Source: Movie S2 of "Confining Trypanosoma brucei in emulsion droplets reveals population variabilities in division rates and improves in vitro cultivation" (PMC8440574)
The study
The authors enclose single bloodstream-form parasites (monomorphic T. b. brucei 427 90-13) in water-in-oil droplets of culture medium, at an average of 0.175 cells per drop, so most drops are empty. Drops of three sizes (0.2, 0.5 and 2 nL) are held as a fixed monolayer in a sealed glass chamber 60 µm deep and kept at 37 °C, and survival and division are followed.

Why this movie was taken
It documents the smallest drops, 0.2 nL, most likely after 24 h of incubation; drop size and file order point to this, but 0 h or 48 h cannot be fully excluded. It is a single transmitted-light greyscale view through a ×10 objective, with no fluorescent marker. The round outlines are drops; the small dark marks inside some are cells. The authors judge life by motion: a cell is called dead if it does not move for 2–3 min, and dead cells look like faint debris. No clock or scale bar is printed; frame interval is not stated.

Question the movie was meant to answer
At this time point, which drops contain cells, how many, and are those cells moving?

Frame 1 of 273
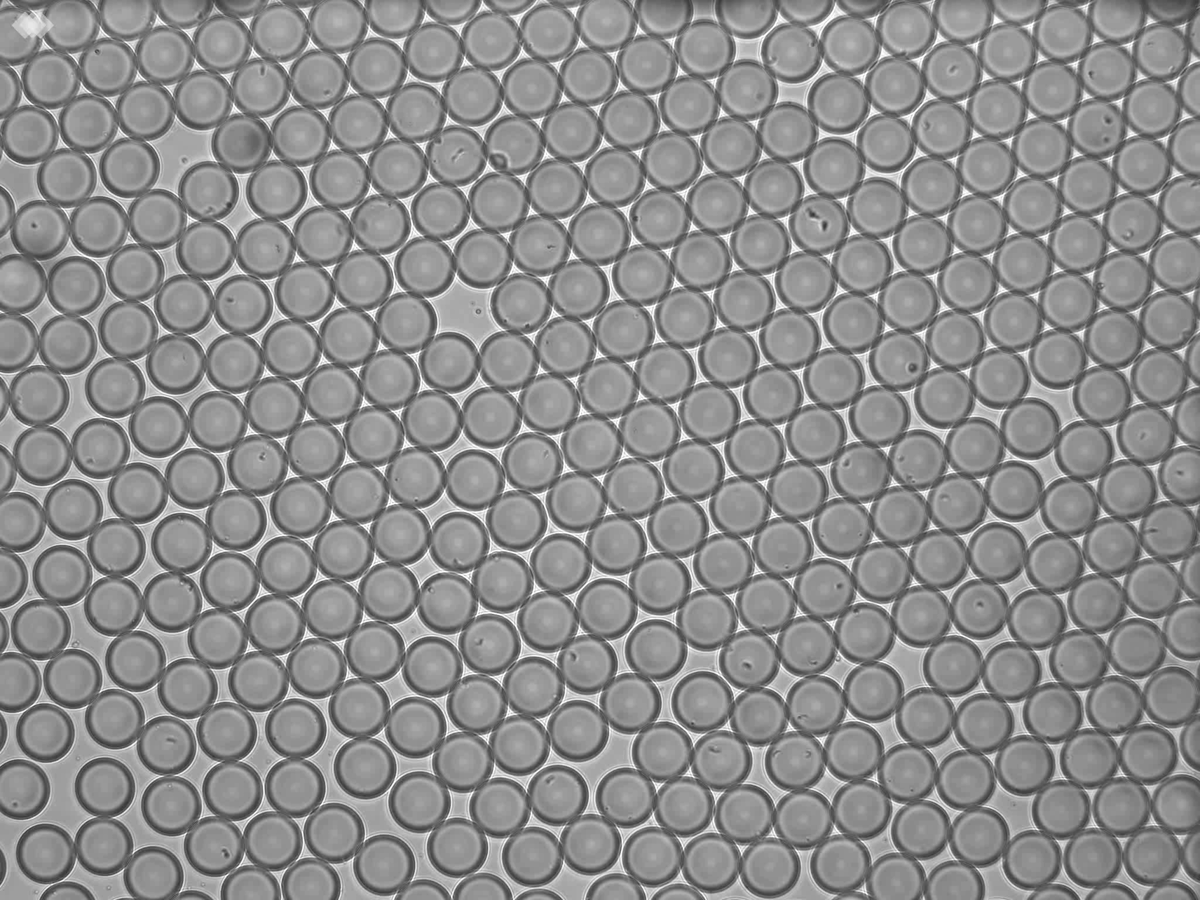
Each drop is a sealed 0.2 nL volume of culture medium that isolates any trypanosome inside it from its neighbours. A bloodstream-form *T. brucei* is a slender cell, about 20 µm long, with one flagellum attached along its body; in other work, beating waves running mainly from tip to base pull it forward, flagellar tip first. Its ATP comes mostly from glycolysis, so it consumes glucose rapidly and excretes mainly pyruvate. In good bulk culture it divides roughly every 6 h. One cell in 0.2 nL equals about 5 million per mL, near or above the usual bulk limit, so this drop size tests whether a parasite can live and divide on very little medium among its own waste.

Most drops are empty, as expected from 0.175 cells per drop, which predicts about 84% empty at loading. Scattered drops hold a single short, dark, elongated body, as in the lower part of the close-up, probably one trypanosome. A few hold two or more marks; these could be daughters of a division, co-loaded cells, or debris. Compact specks at drop edges are less certain to be cells. A single still cannot show flagellar beating, so neither life nor death can be assigned yet.

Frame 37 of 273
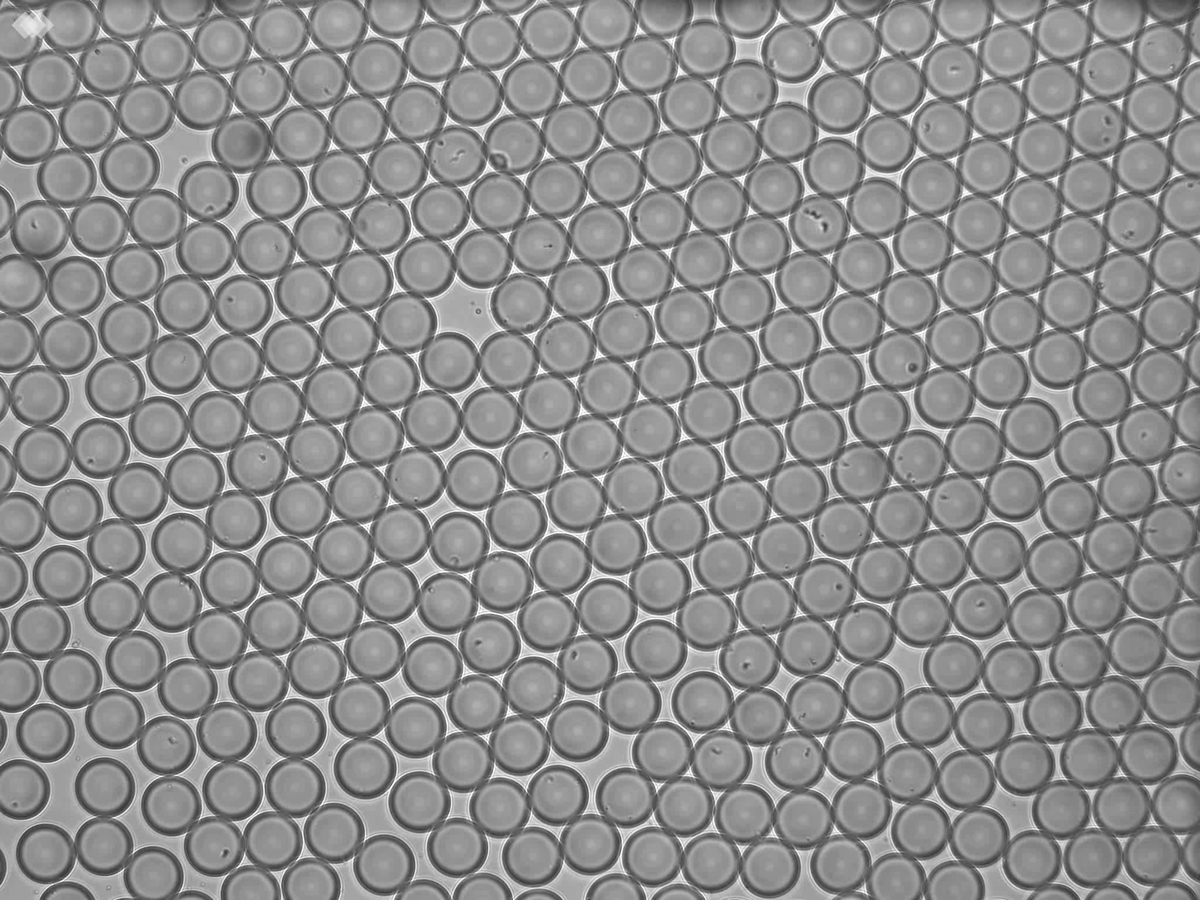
Some trypanosomes are moving within their drops, most likely by flagellar beating, but they travel little. Toward the upper left of the close-up, a single cell changes from a faint streak to a compact dot and back to a streak while staying in the same part of its drop. It is probably tumbling, so that it is seen alternately side-on and end-on, or bending its body. The most conspicuous drop, above the close-up, holds two dark bodies. The longer reaches about 25 µm, the length of one trypanosome, and flexes between a straight and a beaded, wavy outline; the compact one beside it changes less. This suggests two cells, at least one of them active.

In other work, a tumbling bloodstream form stays within a circle of about 25 µm instead of making steady forward progress (PMC4752354), so staying local does not by itself mean a cell is exhausted. Drift or Brownian turning could explain small shifts, but less easily these repeated changes in shape.

Several compact bodies, including those in the lower close-up, barely change. They may be dead, weak or debris; without a known frame interval, the 2–3 min criterion cannot be applied. No division is evident.

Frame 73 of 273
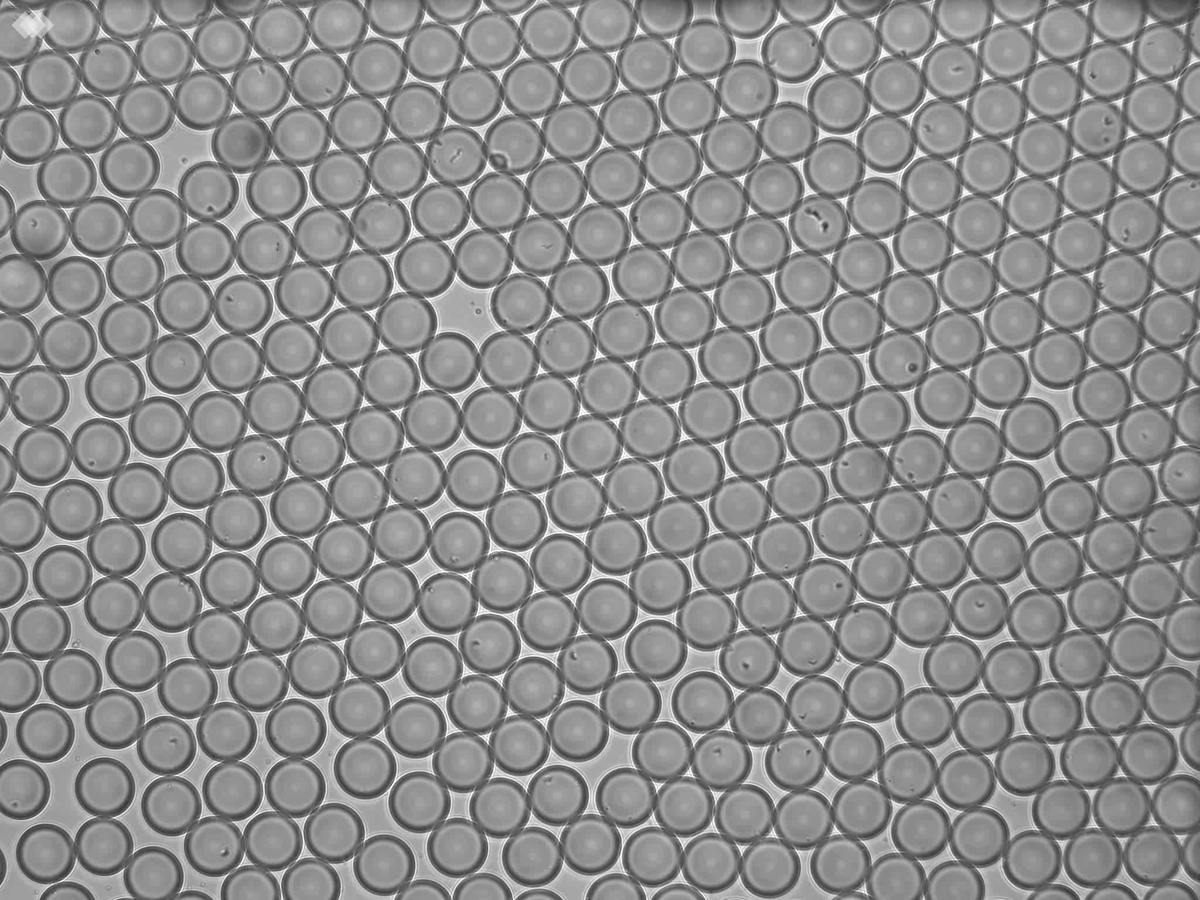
The motile trypanosomes keep turning and flexing without crossing their drops, although a drop is only about four body lengths wide. In the drop toward the left edge of the field, a cell shortens from a slanted streak to a compact hook. Just left of center in the upper field, another lengthens. These changes fit an active flagellum rotating the cell in and out of view.

In the drop with two bodies, the longer one goes from a beaded outline to a smooth, slightly bent diagonal, with one end pointing at its compact neighbor. The beads were therefore bends of one cell, not separate cells. The two stay close, nearly touching; they may be daughters that have not dispersed, or cells stuck together, and no split is visible. Two cells in 0.2 nL equal about 10 million per mL, above usual bulk limits, so glucose loss and acid build-up would be likely stresses if they stayed there for hours.

The round dark body in the upper close-up stays fixed throughout, unlike a slender swimmer; it is probably debris or a rounded, dying cell.

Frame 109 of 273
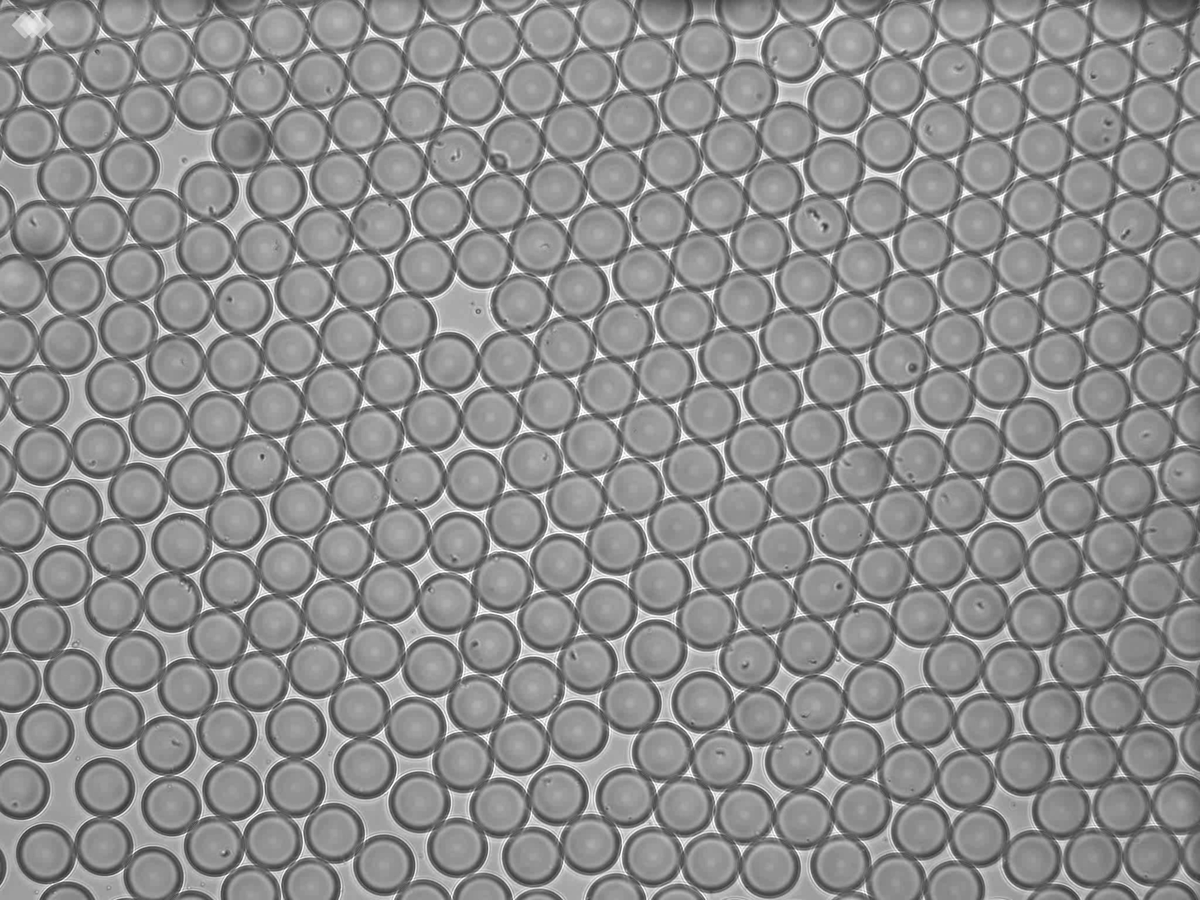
The active trypanosomes still have ATP for flagellar beating, and they keep turning locally. At the upper right of the close-up, a cell near its drop's edge uncoils into two dark parts joined end to end on a diagonal. The whole body is only about 18 µm long, so it is probably one trypanosome lying side-on, with a bend between its dense parts. In other work, *T. brucei* daughters stay joined by a bridge just before abscission (PMC4159584), but no furrow or separation is visible here, so division is only a remote possibility. The cell near the left edge of the field turns from a compact hook back to a streak, which supports tumbling.

Glucose need not yet be exhausted. If the medium holds the usual 25 mM or so, a drop contains about 5 pmol, and cultured bloodstream forms of this strain use about 0.1 pmol per cell per hour (PMC6245841). One undividing cell would then need nearly two days to spend it, and the two-cell drop about half as long; both of its cells keep their places while the longer one flexes. The round body remains fixed, with no sign of life.

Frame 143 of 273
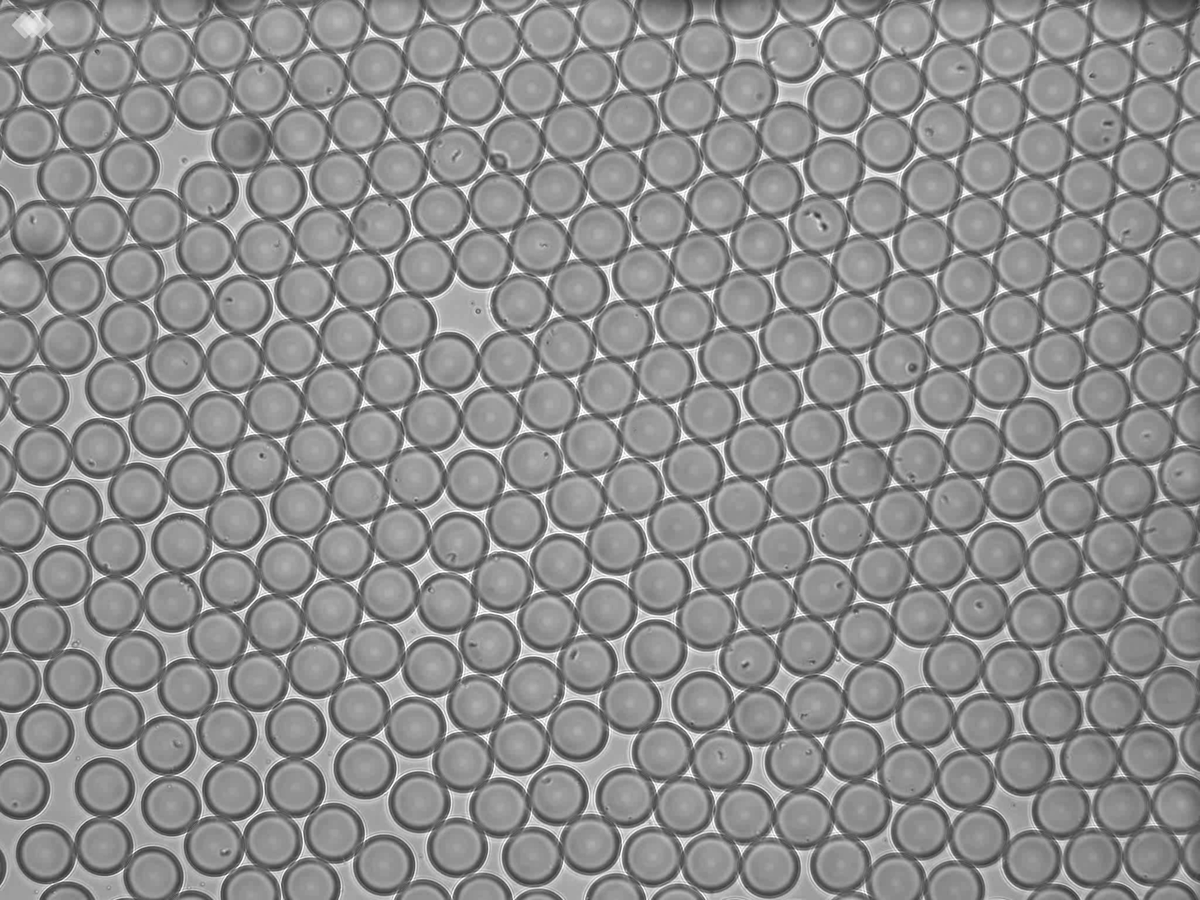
The motile trypanosomes are still spending ATP on flagellar beating, and again it turns and bends them rather than carrying them across their drops. In the central drop of the close-up, a cell lengthens into a slanted streak and then contracts to a compact dot, while its neighbor to the left goes from a streak through a hook to a dot well before it. Different timing in adjacent drops argues against a focus shift and fits independently tumbling cells. Left of center in the upper field, two dark marks merge into one slender, wavy profile, as expected of a single body flexed by its attached flagellum; a second, compact cell moves at the rim of the same drop.

The two bodies in the lower-left drop of the close-up stay separate; they could be daughters or co-loaded cells. The two cells of the most conspicuous drop remain together, the longer one bending at its far end, and no division is visible. The possible end-to-end pair noted earlier folds and shortens as one piece, which favors a single bending cell. The round body is still immobile.

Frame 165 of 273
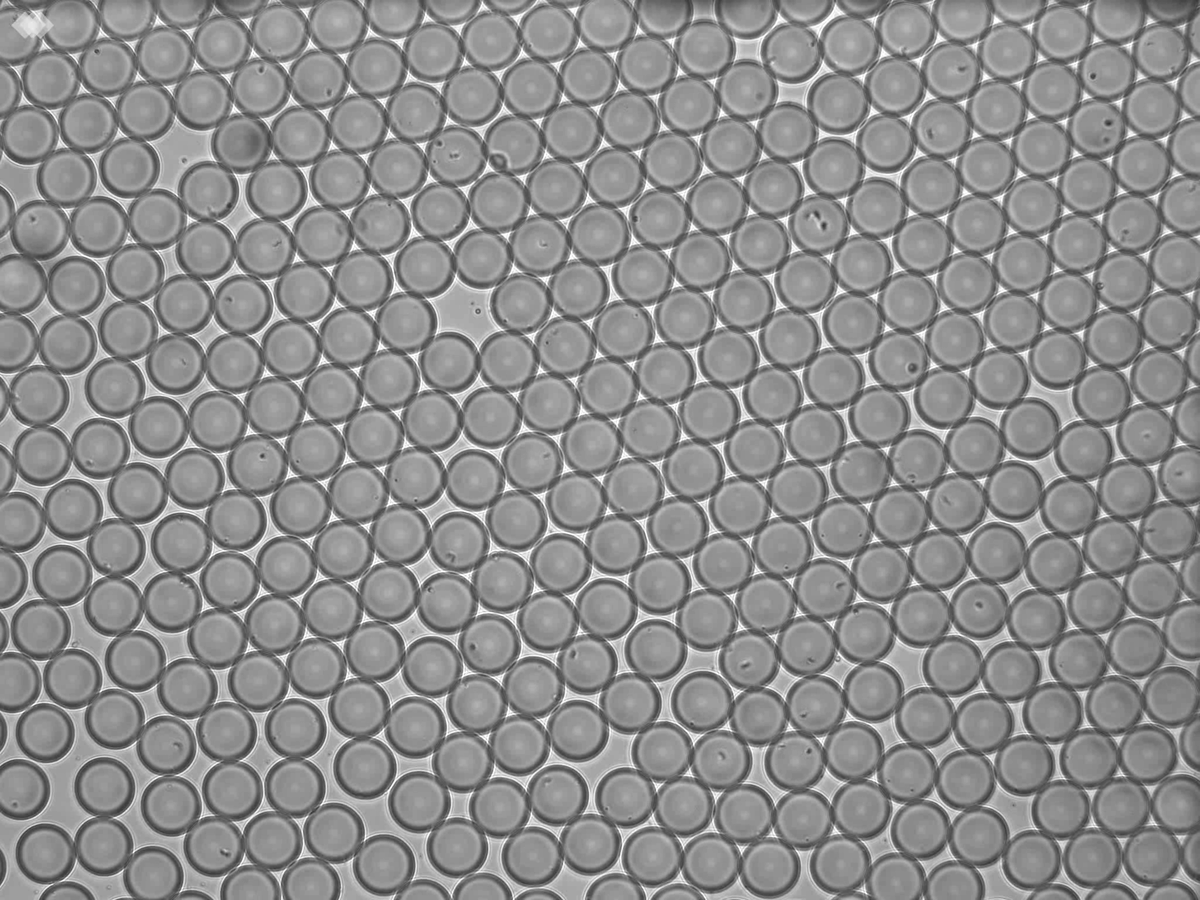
The drop with two bodies still contains at least one cell with enough ATP to beat its flagellum: the longer cell straightens along the line to its neighbor, then folds into a bent, compact outline while the neighbor stays put. Closeness that outlasts this bending makes a physical link somewhat more likely than chance overlap, either incomplete cytokinesis or sticking. The two do not separate, so division is not shown.

Single trypanosomes also keep reorienting. The wavy cell left of center in the upper field shortens to compact marks, while a cell at the right of the close-up goes from a dot to a short streak. Near the upper right of the field, a drop holds two bodies: one contracts from a streak to a dot, probably a cell turning end-on, while the other keeps its position and shape and could be a dead cell or debris.

In other work, bloodstream forms sustain efficient glycolysis by passing electrons to oxygen through the alternative oxidase. Continued movement is therefore compatible with some oxygen supply through the oil, but does not prove it. The round body remains still.

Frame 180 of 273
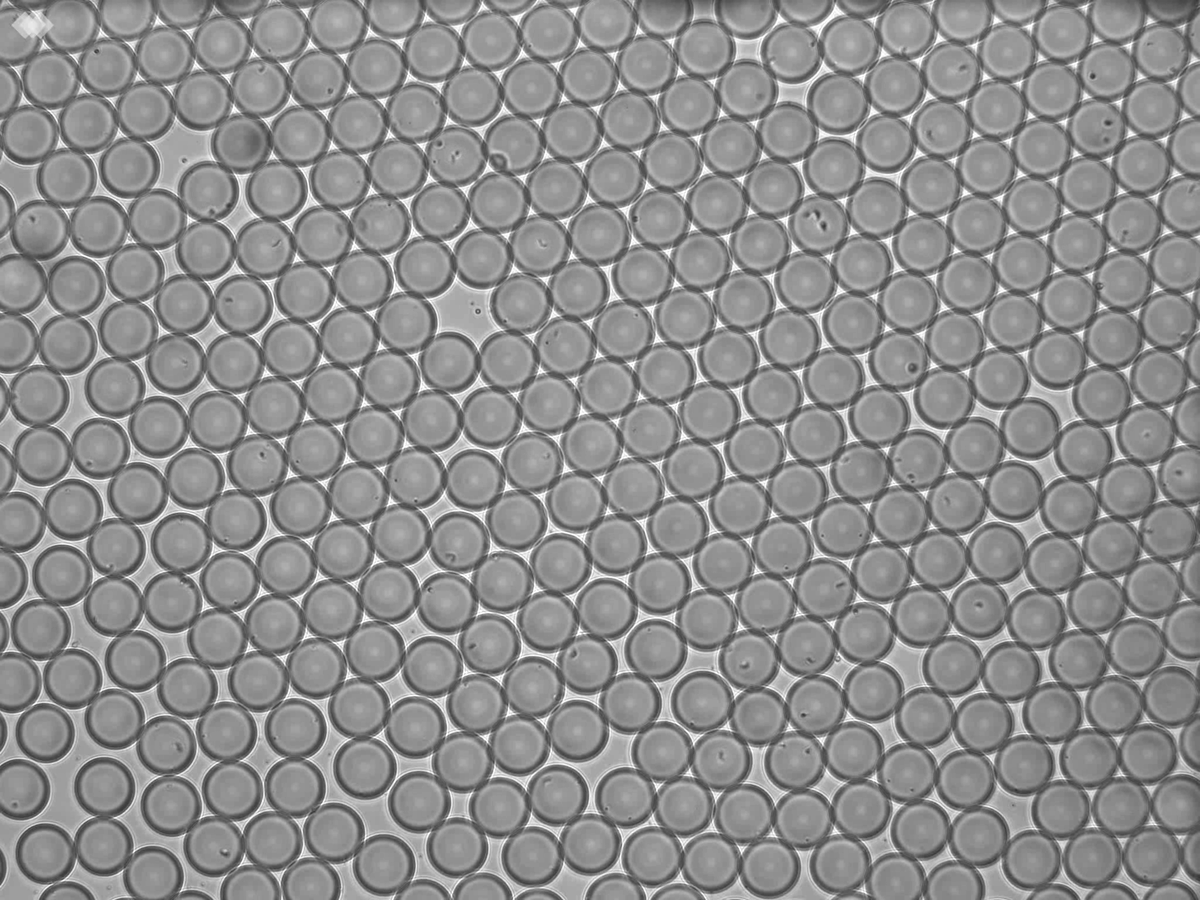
The motile trypanosomes keep bending and turning in place, and no cell clearly divides, stops or crosses its drop. In the lower right of the field, one cell goes from a short streak to a curved profile and a near neighbor becomes more compact, consistent with the continued beating of an attached flagellum. A 0.2 nL drop would be about 70 µm across as a sphere, so in this 60 µm chamber it is only slightly flattened. That leaves a 20 µm cell room to tip end-on, which supports tumbling.

The longer cell of the two-cell drop stays folded beside its neighbor. In other work, depleting several flagellar proteins blocks cytokinesis in bloodstream forms, yet dynein mutants with little propulsive motility are viable in culture (PMC6002391). An assembled flagellum may thus matter more for daughters' separation than strong swimming. Here, motility shows only that cells are alive, not that they are progressing toward division.

In the close-up, the small dark body in the upper middle barely changes. It could be a weak or dead cell, or debris.

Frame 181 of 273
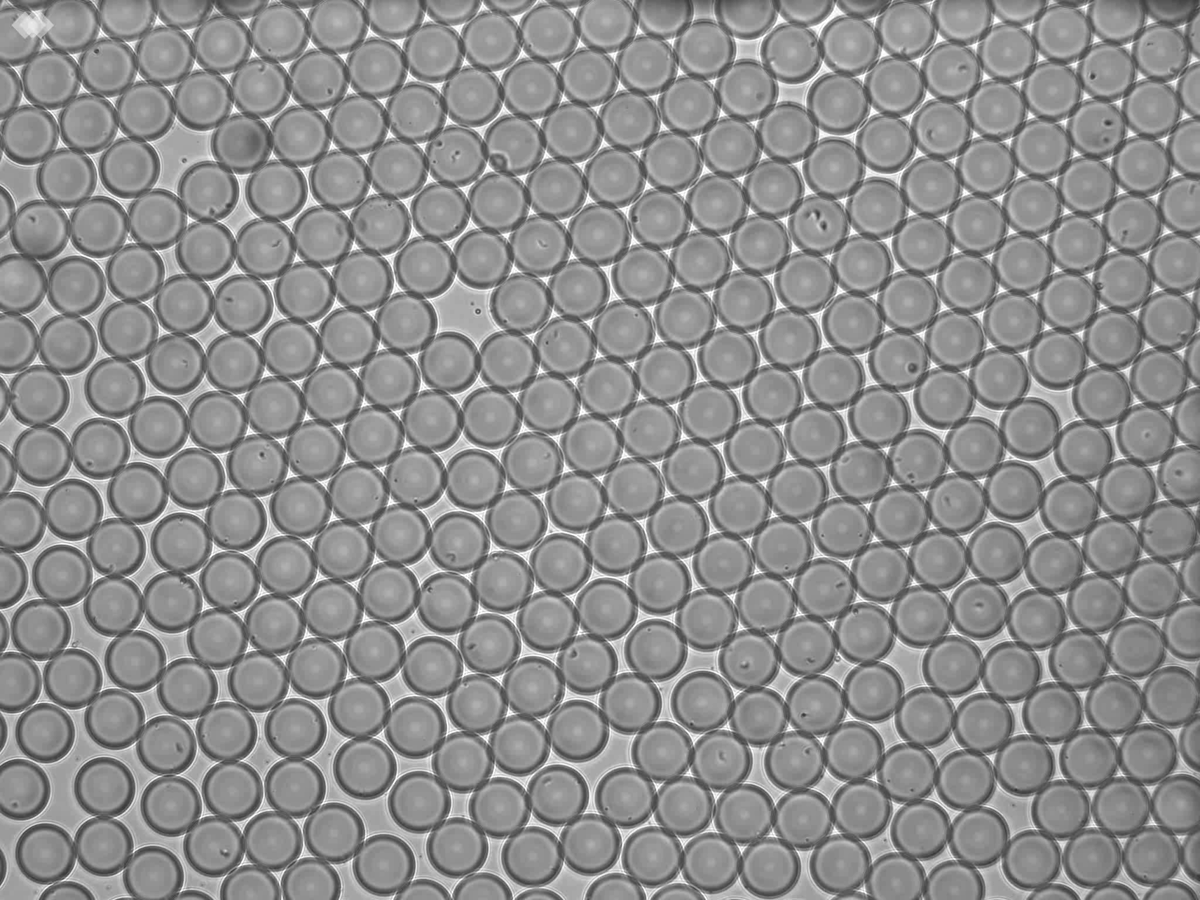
The trypanosomes change too little over this single frame step to show a turn. The single cells keep nearly the same position and orientation, the two cells of the shared drop keep their folded arrangement, and no cell divides or separates. In the close-up, the cell in the lower drop looks slightly more drawn out and the curved one at the right edge slightly sharper, but the whole image, empty drops included, is refreshed and brightens at this step, so neither difference can be read as flagellar bending.

Over the frames just before, the moving cells change slightly at every step while empty drops do not. The tumbling in earlier notes therefore built up from many small changes, and whole-body turning is slow relative to the frame interval. In other work, bloodstream-form flagella beat many times per second, but at this magnification individual waves cannot be resolved. Stillness across one step thus says nothing about death: a live cell between turns and a dead one would look alike. The compact bodies at drop edges remain unclassified.

